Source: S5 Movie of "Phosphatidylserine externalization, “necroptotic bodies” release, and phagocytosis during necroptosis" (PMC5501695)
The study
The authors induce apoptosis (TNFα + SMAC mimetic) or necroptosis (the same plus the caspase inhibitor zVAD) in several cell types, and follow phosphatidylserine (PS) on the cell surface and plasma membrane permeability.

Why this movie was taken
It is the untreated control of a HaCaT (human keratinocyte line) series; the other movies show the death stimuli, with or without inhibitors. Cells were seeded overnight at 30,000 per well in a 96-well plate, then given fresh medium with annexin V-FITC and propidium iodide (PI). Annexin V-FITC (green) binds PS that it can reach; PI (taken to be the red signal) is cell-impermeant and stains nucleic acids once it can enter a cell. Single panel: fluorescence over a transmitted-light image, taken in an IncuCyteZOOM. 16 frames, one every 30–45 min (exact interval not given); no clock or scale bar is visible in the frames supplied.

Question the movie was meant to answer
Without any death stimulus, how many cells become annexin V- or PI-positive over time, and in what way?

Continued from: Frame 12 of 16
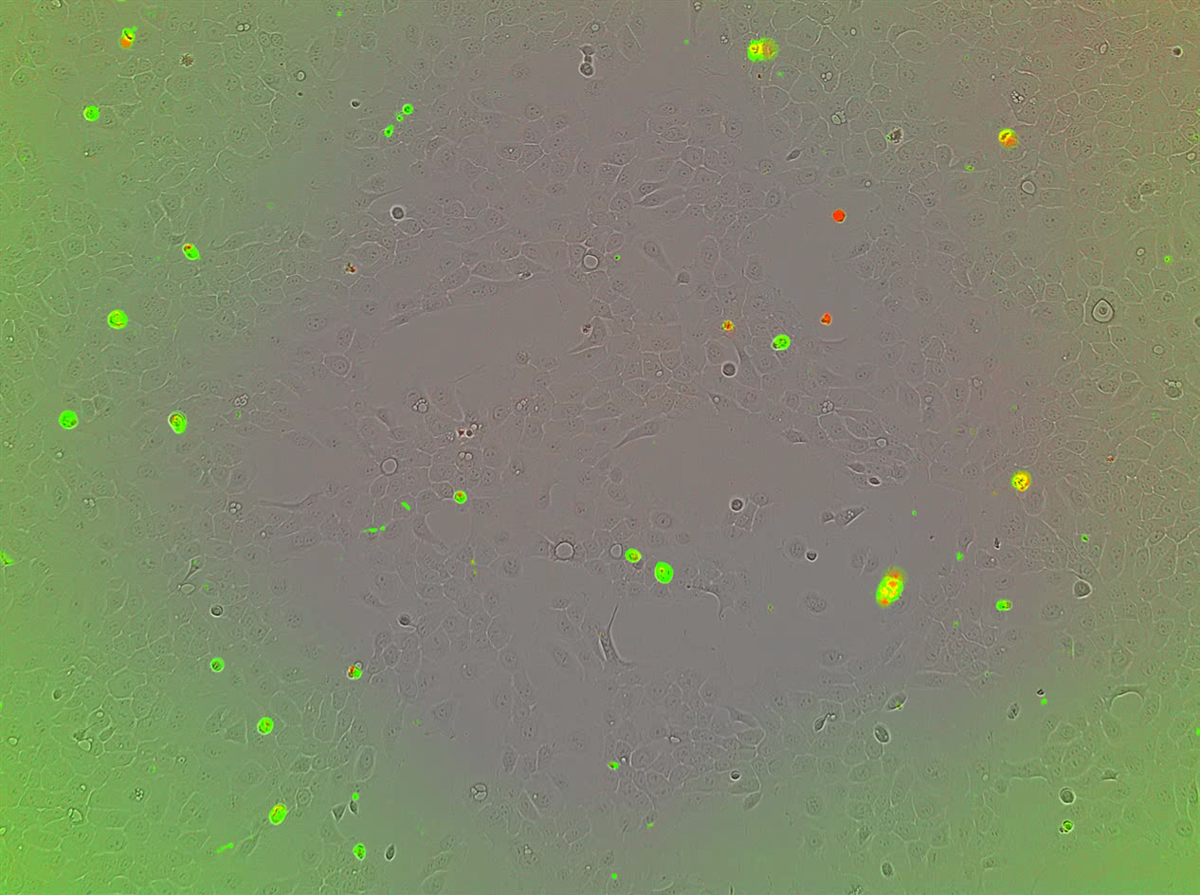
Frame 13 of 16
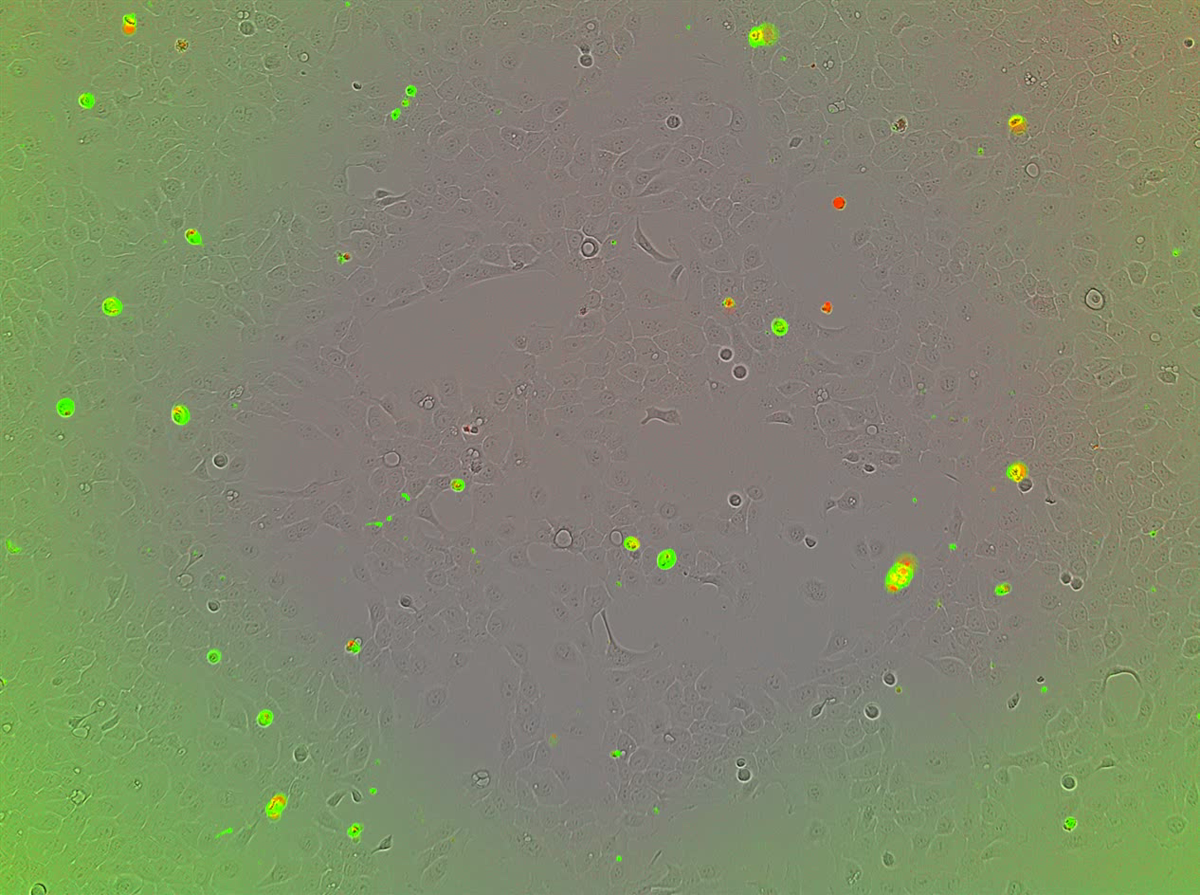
Proliferation is now more evident than death. A rounded cell on the right side of the layer becomes a touching pair, probably a division, supporting the view that rounding without either probe usually marks mitosis here. Beside the cell rounded at frame 12 near the condensed body, a second unlabelled cell is now round; the two do not touch and each is about as large as the first was, so they are more probably two cells entering mitosis than daughters. Unlabelled rounded cells rise from about 20 to nearly 30.

I find one clear new PS exposure: a small, dark, granular body in the upper-left layer gains annexin V patches. A weak red signal preceded them, as in the condensed cell, and the granular cell that contracted in the upper-left layer at frame 12 now shows one too, still without clear annexin V. Because living rounded cells lack it, slight dye entry or autofluorescence of condensed contents is more likely than darkness alone. The condensed cell is now round and broadly annexin V-positive, still without strong PI, and labelling also spreads beyond the rim of the lower-right body.

Membrane failure continues in older casualties. A lower-left annexin V-positive body shows stronger PI, and a small body right of the large permeable one gains a probable PI patch, though rotation could contribute.

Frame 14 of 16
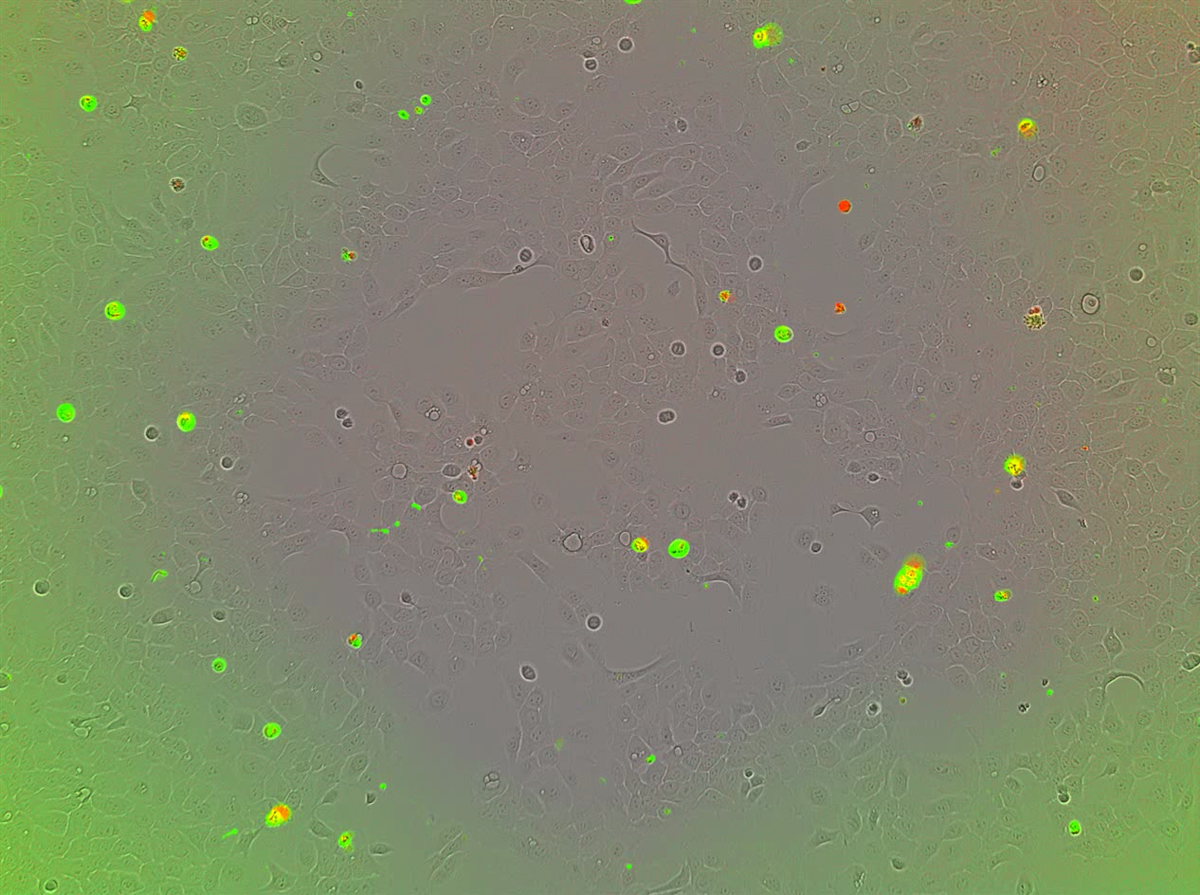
Both fates now show in single cells over one interval. On the right side of the layer, a cell that lay flat at frame 13 has contracted into a granular, heavily blebbed body, and another dark, granular body appears in the upper-left layer where a flat cell lay. Neither binds clear annexin V, though both carry a weak red signal, which living rounded cells lack and which could be slight dye entry or autofluorescence of condensed contents. They are probably entering apoptosis: contraction and blebbing within one interval, ahead of strong PS exposure. One new exposure is visible: the upper-left granular cell that contracted by frame 12 now binds annexin V in patches, about two intervals later.

Among older casualties, the star-shaped body's former compact neighbour gains more PI along one side, so its membrane is probably failing several intervals after PS exposure, while the star-shaped body itself stays largely PI-free.

Division continues alongside. A rounded cell in the central gap becomes two touching cells, and an angular, spread cell nearby becomes a rounded, slightly waisted oval without label, probably in mitosis. Across the layer, unlabelled rounded cells increase from nearly 30 to almost 40.

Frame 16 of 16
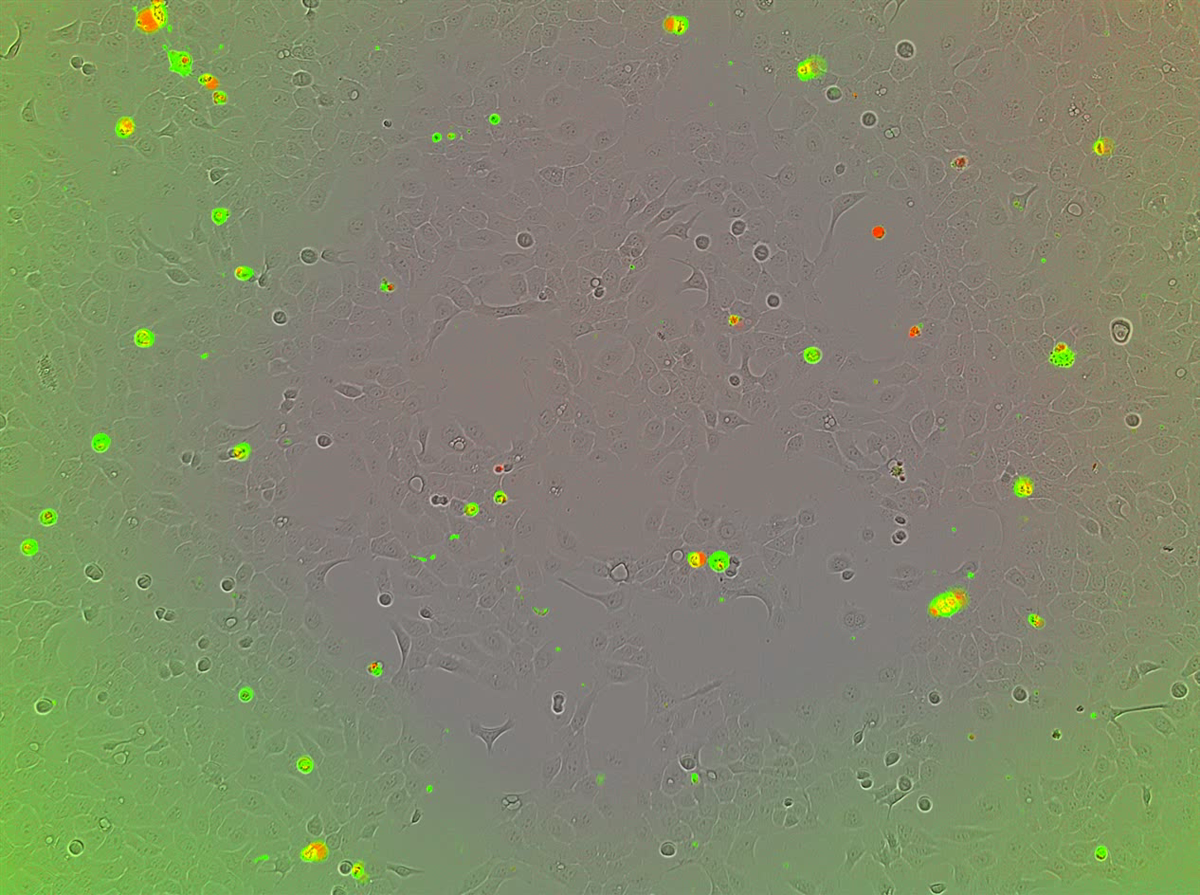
The cells that contracted by frame 14 now complete the step predicted for them: both the right-hand blebbed cell and the upper-left granular body expose PS by frame 15, within about one interval, and bind more annexin V by frame 16. A dark, granular body in the left-centre cluster does the same. None shows strong PI, though red fragments on the right-hand cell leave slight leakage possible. A long-condensed body in the upper-right layer breaks this order: its weak red signal strengthens while it binds almost no annexin V. Another cell right of the central gap has newly condensed without strong annexin V.

Older casualties progress more slowly: an upper-left PS-positive body gains PI, and the star-shaped body's neighbour is now PI-positive across one half. Some labelled bodies at the upper and left edges drifted into view.

Meanwhile, a spread cell in the gap rounds up by frame 15 and becomes two cells by frame 16, and unlabelled rounded cells rise from almost 40 to about 55, so mitotic entry probably outpaces new death.

Without a stimulus, death thus stays sparse, asynchronous and mostly PS-first, within a dividing layer. This is probably background apoptosis, but caspase dependence is untested here.

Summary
These untreated keratinocytes form a dividing epithelial layer with slow, scattered background death. Living cells keep PS on the inner membrane leaflet and exclude PI, and most do so throughout the roughly 7.5–11 h recorded. At the start, about ten bodies and particles already bind annexin V, three of them with PI; by frame 3 (1–1.5 h) the large annexin V-only body, and probably a smaller one, become permeable. New PS exposure appears in single cells by frames 4–5, peaks at about six cells at frame 8 (3.5–5.3 h), falls to about one per interval at frames 11–14, then returns in three cells at frame 15 (7–10.5 h). In the best-followed cells, contraction or blebbing comes first, PS exposure follows within about one to three intervals, and strong PI enters later or not at all. This order fits apoptosis ending in secondary necrosis. Meanwhile, unlabelled cells round up and some become pairs, most clearly at frames 11–16; rounded cells stay near 20 per field until frame 12, then reach about 55, so proliferation continues beside death.

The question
The movie answers this partly. Labelled cell-sized bodies rise from about seven (plus small particles) at frame 1 to roughly 35 at frame 16, but field drift brought some into view; about twenty-five new PS exposures can be followed among many hundreds of cells, suggesting a few percent. In the matching TNFα plus SMAC mimetic movie, most remaining cells label by frame 12. Fewer bodies also take up PI, roughly 40–70% by the end depending on how faint a signal is counted. The manner is clearer than the number: isolated, asynchronous, usually PS-first (frames 1–3, 4–6, 7–10 and 8–14). A qualification is that several condensing cells gain a weak red signal before clear annexin V (frames 9–10 and 11–14). Living rounded cells lack it, so it may be slight early dye entry or autofluorescence rather than mere darkness. An exact rate is out of reach with one drifting field, uneven annexin background and an imprecise interval. Caspase dependence is untested, and seeding or medium change may contribute to this baseline.

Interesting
First, the delay from PS exposure to PI entry varies widely. The upper-edge cell takes about two intervals and the right-hand cell about three; the star-shaped body stays largely PI-free from frame 8 to 16, and a small lower-left body apparently throughout. Rupture may be separately regulated, or some bodies may lack nucleic acid. Confidence: fairly high for the delay, low for cause. Test: nuclear labelling with GSDME or NINJ1 knockout.

Second, corpses persist and diverge. One initially double-positive body loses its visible annexin V rim as PI brightens and then holds PI, though strong PI display may mask annexin V. The large body loses about 40% of its displayed PI signal while annexin V rises. Membrane shedding or nucleic-acid loss could explain this, and neighbours may clear corpses poorly. Confidence: moderate for the large body, low for the small one. Test: membrane and histone reporters, with added phagocytes.

Third, unlabelled rounded cells more than double between frames 12 and 16. Fresh medium or replating may have partly synchronized division, though loosened adhesion is possible. Confidence: fairly high for the increase, low for cause. Test: phospho-histone H3 counts and a cell-cycle reporter, with and without medium change.

